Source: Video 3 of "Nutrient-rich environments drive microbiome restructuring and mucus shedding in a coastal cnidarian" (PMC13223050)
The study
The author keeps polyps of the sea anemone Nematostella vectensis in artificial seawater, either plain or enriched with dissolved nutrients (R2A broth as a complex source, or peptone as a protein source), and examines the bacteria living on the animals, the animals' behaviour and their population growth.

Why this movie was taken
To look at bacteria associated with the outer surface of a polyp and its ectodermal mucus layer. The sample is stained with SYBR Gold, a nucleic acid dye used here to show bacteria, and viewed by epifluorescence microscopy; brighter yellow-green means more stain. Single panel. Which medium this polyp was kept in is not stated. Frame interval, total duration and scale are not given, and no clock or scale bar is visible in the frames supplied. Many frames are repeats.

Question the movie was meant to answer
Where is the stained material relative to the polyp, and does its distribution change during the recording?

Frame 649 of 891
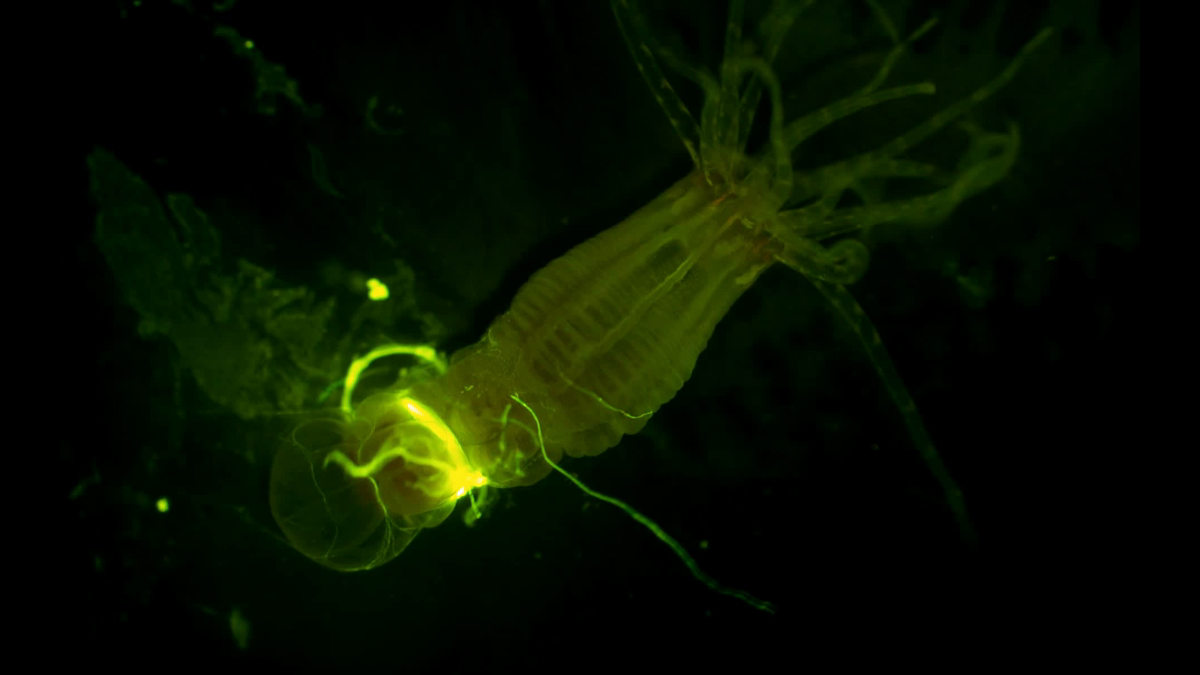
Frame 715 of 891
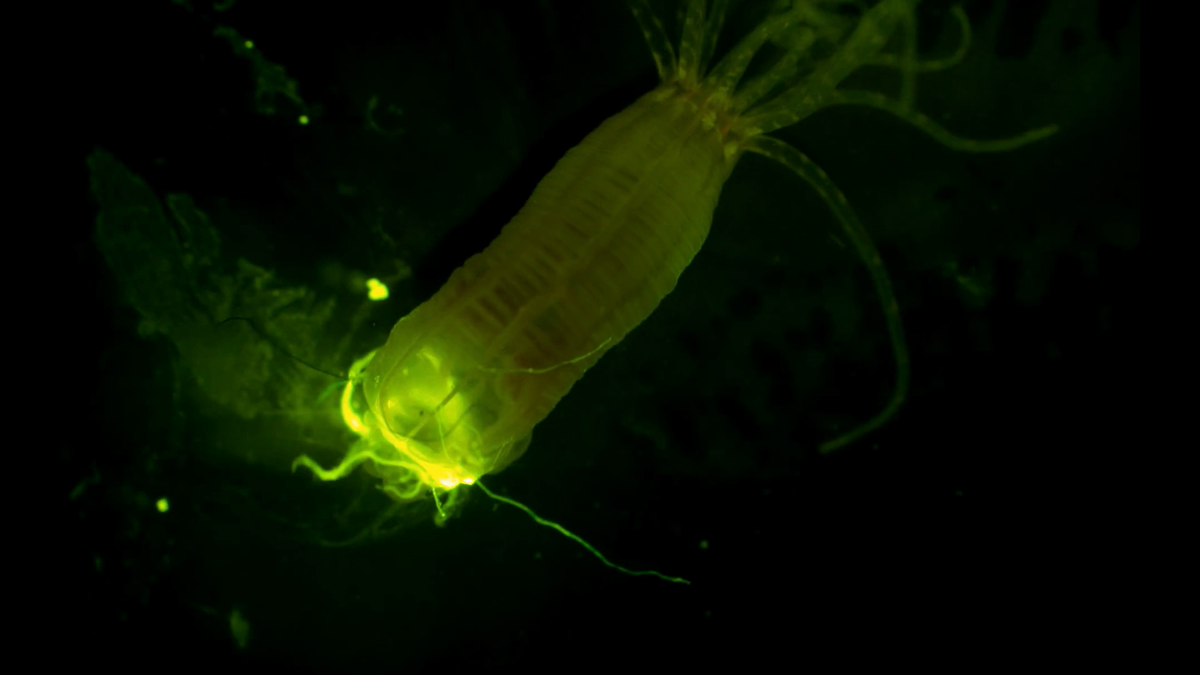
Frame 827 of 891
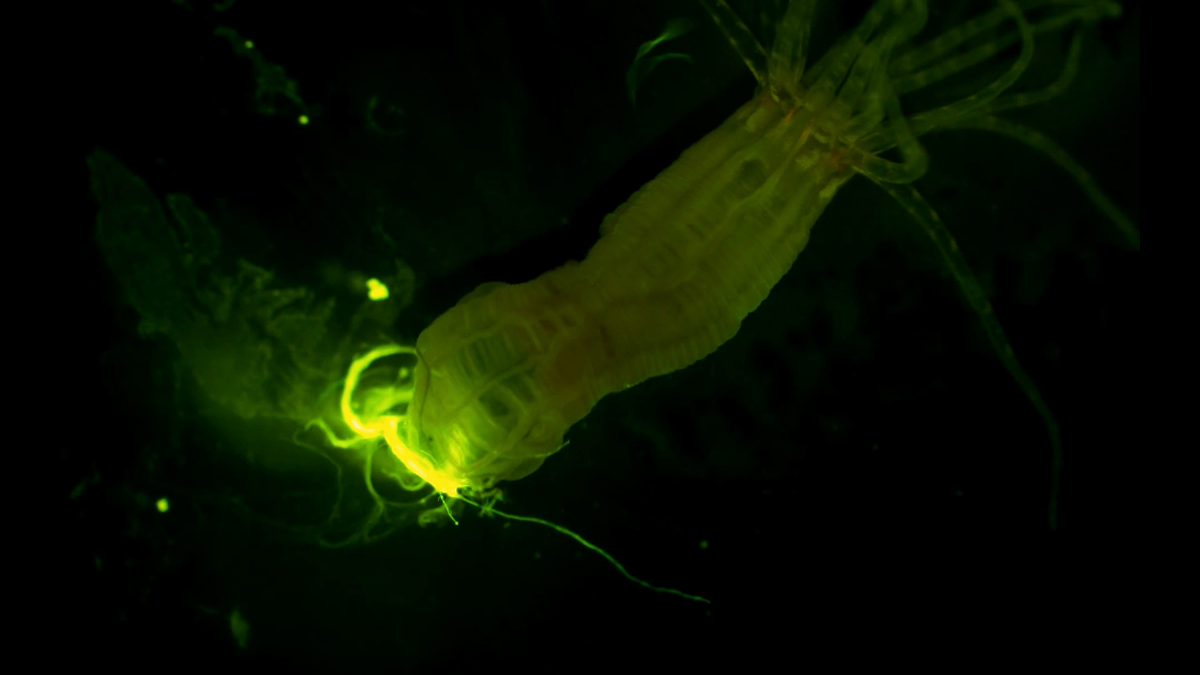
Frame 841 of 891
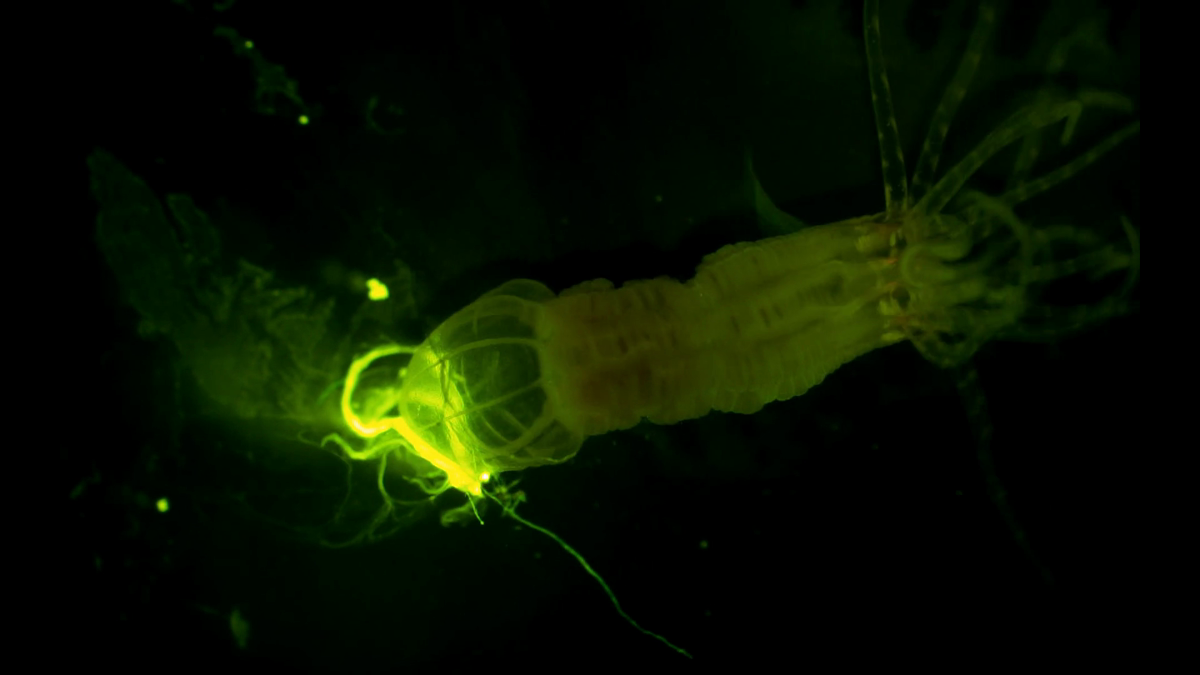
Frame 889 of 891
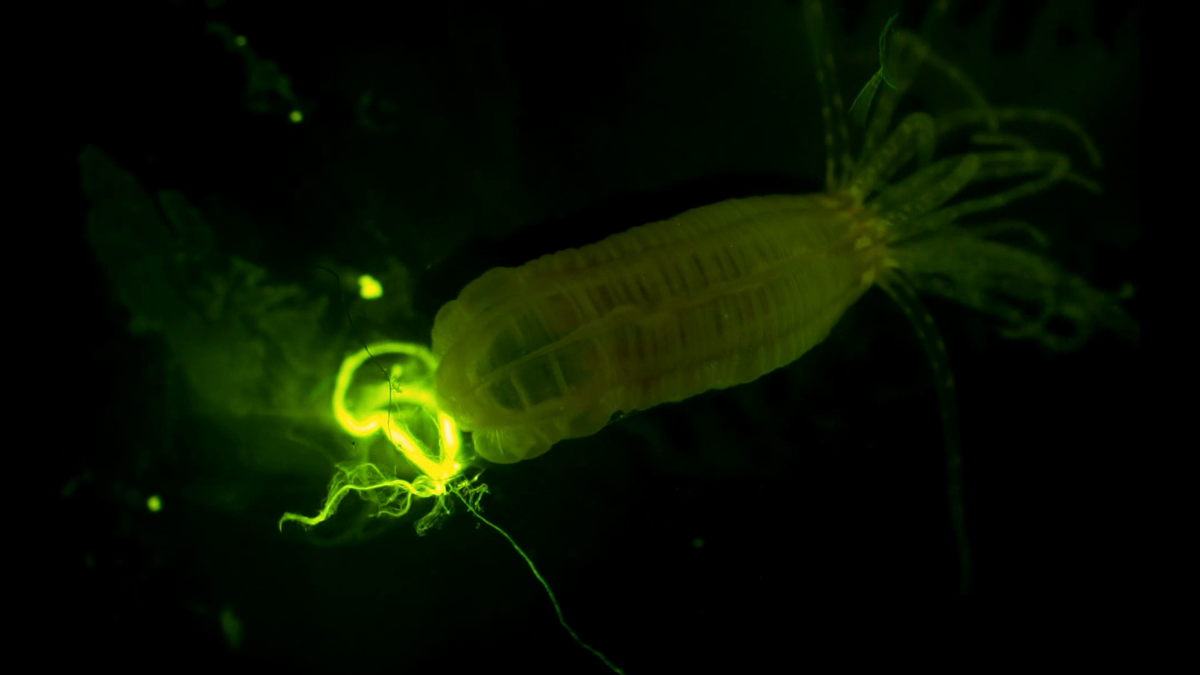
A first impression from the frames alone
Polyp works its foot out of one cohesive stained sleeve, which stays behind as a closed hoop. Seen: the belt that encircled the mid-column ends beside the foot as a rope and loop with trailing cord and threads, while column and foot are almost free of bright stain. The hoop's far limb shows through the foot when it is inflated and remains outside when the foot withdraws, so it belongs to the coat and not the body wall. Inference: the animal can move most of its surface-associated stained material off in a single piece, which would export much of an outer bacterial load at once instead of gradually. Final separation is not shown, and single bacteria are not resolved.

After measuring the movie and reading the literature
One anemone's slime ring slips toward its foot
In one sea anemone, a brightly DNA-stained ring of slime lay still on the dish while the animal pulled its body through it until its foot came out, whereas the paper, and the other four ring exits that could be followed in its movies, have the ring coming off at the mouth end.

What could not be tested comes first: the film ends before full separation, nothing shows what holds the ring, and bacteria are not resolved. The foot-end exit is one event, 1 of 5 exits followed in three movies; the other four, one of them inferred between frames, are at the tentacle end.

The first reader's description holds. A bright belt encircles the mid-column at the start. By the end it is a closed hoop with frayed cords beside the foot, and the column is nearly free of bright stain: the bright fraction in hand-drawn body regions falls from 0.30 to 0.0001. Bright area in the whole frame is similar at start and end, though it dips midway, which argues against simple bleaching. The inflated foot sits inside the hoop, and both limbs are outside when the foot withdraws at 863 and 889, so the hoop is coat and not body wall. At 875 the foot is against it again, so the exit is to-and-fro.

Much of the movement is the animal's. At accepted matches from frame 299 to 625 the loop keeps its offset from a debris sheet within one or two pixels, across two field jumps; from 675 to 857 it moves no more than one pixel. Earlier the stain drifted with the body. The polyp pulls itself, tentacles first, through a ring that lies still. Adhesion to debris is a guess.

Both companion movies show cohesive rings being left. In Video 2 a closed ring is abandoned whole at frames 195-198 and is still in the dish later. Video 1 shows it unstained. So complete separation is seen elsewhere, always at the mouth end. The Video 2 ring was also near-still beforehand (weak scores), which speaks against stillness alone choosing the end.

The paper, the nearest work I opened, already reports rolled mucus, a detachable ring, dense stain in it and little on the polyp, with 16S of rings. It says load was not counted. The reader's idea of exporting bacteria in one piece is therefore the author's own, still qualitative.

What is left as new is small. Methods, Results and Figure 3 all say the oral end; in this movie the foot is what comes out. I read the legend of Figure S1 but not its pictures, so a similar case there is possible. It may be a one-off due to debris or handling. Filming single polyps on clean and sticky floors would tell.

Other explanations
(a) Polarity misread: about 3%; tentacle crown and clear foot are plain.
(b) Temporary slippage, with the sleeve drawn back later: about 15%; the foot is out at 863, back against the hoop at 875, out at 889, then the film ends.
(c) Body wall or transverse fission instead of a coat: about 2%; the foot ends complete outside the hoop. Fission separates a body fragment (PMC10264993).
(d) Stain mostly host DNA, shed cells or nematocyst threads in mucus: about 25% that it is a major part; SYBR Gold stains any nucleic acid and cells are not resolved. Untested.
(e) Bleaching, focus or saturation giving the bare column: about 3%; bright area at the end matches the start, although it dips midway.
(f) A one-off caused by handling, staining or contact with the debris sheet: about 45%; 1 of 5 exits, one animal, medium unstated. Compatible with the main explanation but would remove its general interest.

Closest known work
PMC13223050 (opened, the source) is the nearest: same species, same cohesive ring shedding, same dense stain in the ring. Left as new: one ring passing over the foot end, and the measured stillness of that ring while the body moves through it. PMC10264993 (opened by keyword): Nematostella fission by pinching near the foot; tissue, not a coat, is lost. PMC11980362 (not opened, abstract opening only): Hydra microbiota shifts and disease; no coat shedding in what was shown. PMC4288373 (not opened): shed leech mucus carries bacteria; different animal. Glasl et al. 2016 on shed coral mucus is cited by the source and I did not read it. Searches for anemone sheath, moulting and surface cleaning found no foot-end exit, in titles and abstracts only.

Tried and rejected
Line profile across the far limb of the hoop in debris-aligned frames: too broad to locate the limb. Loop template before 299 and at 609, 635, 647: false matches, discarded. Video 2 hook template: scores 0.63-0.88, position roughly steady from about 165 to 210 except an outlier at 195, and false later; weak support only. Video 1 exits scored by eye, one inferred between sampled frames; other polyps overlap or leave the field. Claim that debris anchoring decides the exit end: lowered from 65% to 30% because it was not tested and a near-still ring also left orally. General claim about the exit pole: lowered from 0.45 to 0.30 because it rests on 1 of 5 exits.

